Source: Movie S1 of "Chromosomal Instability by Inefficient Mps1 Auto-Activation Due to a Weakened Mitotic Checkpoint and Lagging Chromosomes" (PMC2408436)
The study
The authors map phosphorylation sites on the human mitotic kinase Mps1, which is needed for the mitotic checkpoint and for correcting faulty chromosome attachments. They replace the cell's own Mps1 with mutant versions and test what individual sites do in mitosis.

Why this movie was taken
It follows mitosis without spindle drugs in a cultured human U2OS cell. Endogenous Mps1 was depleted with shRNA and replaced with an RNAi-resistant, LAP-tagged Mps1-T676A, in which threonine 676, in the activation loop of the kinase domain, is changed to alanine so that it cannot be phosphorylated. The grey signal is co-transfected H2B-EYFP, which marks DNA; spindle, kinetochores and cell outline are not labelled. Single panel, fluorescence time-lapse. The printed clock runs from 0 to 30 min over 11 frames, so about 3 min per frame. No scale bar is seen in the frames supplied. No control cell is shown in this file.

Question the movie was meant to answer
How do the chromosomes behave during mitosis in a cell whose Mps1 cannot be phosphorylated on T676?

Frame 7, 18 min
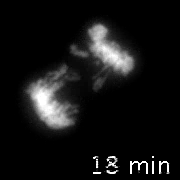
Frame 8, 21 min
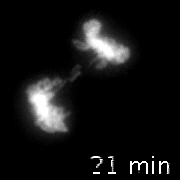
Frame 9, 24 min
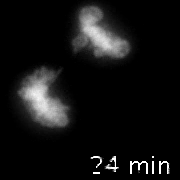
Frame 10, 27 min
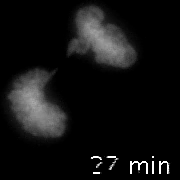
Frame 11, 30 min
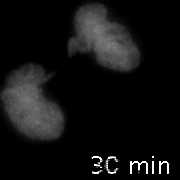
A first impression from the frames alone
The spike and the bud's tail point at each other along nearly one line, suggesting a hidden DNA bridge. Seen: at 24 and 27 min the spike of one nucleus, extended across the gap, runs close to the tip of the bud's tail on the other. Both tips stay nearly in place to 30 min while the nuclei swell, although the spike then tilts to a shallower angle. Both structures lie on the side where a chromatin chain joined the sets at 15 min. Inference: they may be the two ends of one sister link, joined by a thread too thin or too histone-poor for H2B-EYFP to show. The notes treated spike and bud separately. Two laggards on the same side of the spindle could align by chance.

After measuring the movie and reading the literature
Facing DNA tips, but no hidden bridge shown
In one dividing cell a DNA spike on one daughter nucleus faces a DNA tail on the other, but they line up closely in only one of three frames, both lie along the division axis as left-over lagging chromosomes would, and a joining thread was neither seen nor testable here.

What would settle a hidden DNA bridge, staining for bridge proteins, cutting, or many cells compared with random pairings, cannot be done here. What follows is one cell in three frames.

Chromosomes that lagged in anaphase are drawn late into the daughter nuclei. By 24 min one nucleus carries a thin spike and the other a side bud with a tail. Both are real: a detector finds one on each nucleus in 3 of 3 frames. Their tips face each other across 14-17 pixels. The spike aims within 1-4 pixels of the tail's tip. The tail does not return the aim: it points 36, 21 and 44 degrees off the joining line. The pair is near one line at 27 min, and only loosely before and after.

An ordinary reason exists. The joining line is close to the spindle axis in all three frames (40, 46, 43 against 49, 46, 43 degrees). Lagging chromatin is expected to stretch along that axis and leave its remnant facing the gap (established knowledge). In the other T676A movie a bud and a blunt corner also lie loosely opposite, 7-12 pixels off-axis, without a spike/tail pair.

Several measurements go the other way. The tips share one lateral track, about a one-in-ten coincidence. Between 24 and 27 min both tips moved the same way, although the tail's own nucleus moved the opposite way, as a link could cause. The tail also swung towards the gap between 21 and 24 min, and the tip gap barely changed as the nuclei separated. Chance alignment as good as at 27 min is about 1% in a simple model, 5-14% in the other frames, for a pair picked after looking. Yet by 30 min both protrusions had turned away from the line, which a taut thread should prevent.

Ancestry does not decide. With 3-min sampling the laggards cannot be matched between 15 and 18 min. At 21 min the laggard's tip is 10-15 pixels from a lower protrusion of the opposite set and 13-15 from the bud's body, too similar to choose. The gap looks empty, but its background is clipped to black, so a faint thread would be lost.

The paper marks this cell's laggards at 18 and 21 min and favours merotely; its stills stop before the tips appear. Hidden threads lasting into telophase are known from other settings, and a review warns they can be taken for attachment errors.

Seen: two facing protrusions along the spindle axis. Inferred: laggard remnants aligned by geometry, about 68%. Untested: any link. A surviving thread stays possible, about 15%.

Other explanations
1) Hidden thread still joining the tips: about 15%. For: shared track, co-movement at 24-27 min, tail turning from 145 to 77 deg between 21 and 24 min, near-constant gap. Against: no signal; tail off the line in 3 of 3 frames; spike and tail both diverge further by 30 min, when a taut tether should straighten them. A slack or too-faint thread stays possible.
2) Formerly linked sisters whose link was already broken by 24 min: about 12%. For: chromatin chain on that side at 15 min. Against: identities are lost between 15 and 18 min (3-min sampling). The partner at 21 min is undecided: from the laggard tip the upper set's lower protrusions are 10.0-14.9 px away, the bud's body 13.2-15.1 px and the bud's outer tip 24-27 px, depending on threshold. The lower protrusion is only slightly nearer, and the bud body lies nearer the laggard's own axis, so this does not exclude the bud.
3) Tips at different depths, aligned only in projection: about 5% as sole cause; not testable in one plane.
Chance model (random lateral position and angle): alignment this good in 7.5%, 1.1%, 6.8% of pairs at 24, 27, 30 min. Varying its assumptions gives 5-14%, 0.8-2.2%, 5-12%. Frames are not independent and the pair was chosen after looking, so this neither proves nor dismisses a link.

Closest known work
Nearest opened: PMC6316547 (passages), a review of bulky bridges, laggards and ultrafine bridges, which warns that DNA entanglement can be misread as an attachment error. Same idea; no Mps1, no tip pairs.
PMC2408436 (opened): same cell and laggards, stops before the tips.
PMC12528419 (opened, passages): intact chromatin bridges put nuclei under tension and elongate them along the bridge, less so once broken; the bridges there are visible.
PMC13468122 (opened, passages): ultrafine bridges in ICRF-193-treated HeLa cells persist through telophase, moving from RPA to ESCRT-III; different cause and markers.
PMC3338505, PMC3401297, PMC8565832: abstracts in search results only.
Left as new: only the description of one facing spike/tail pair in one T676A cell. None found in 7 searches.

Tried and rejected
Faint strand on log-scaled frames and along 13 parallel lines: none, but sensitivity is limited by the unknown black clip. Integrated brightness to match sister laggards (8293, 4838, 1870, 5175): contaminated by halo, undecided. Partner by distance at 21 min: differences too small to decide. Nuclear swelling as the full explanation of still tips: only partly holds, because the tail tip moved against its nucleus at 24-27 min. Second pair in Movie S2: only a looser, blunter one. No wild-type movie.

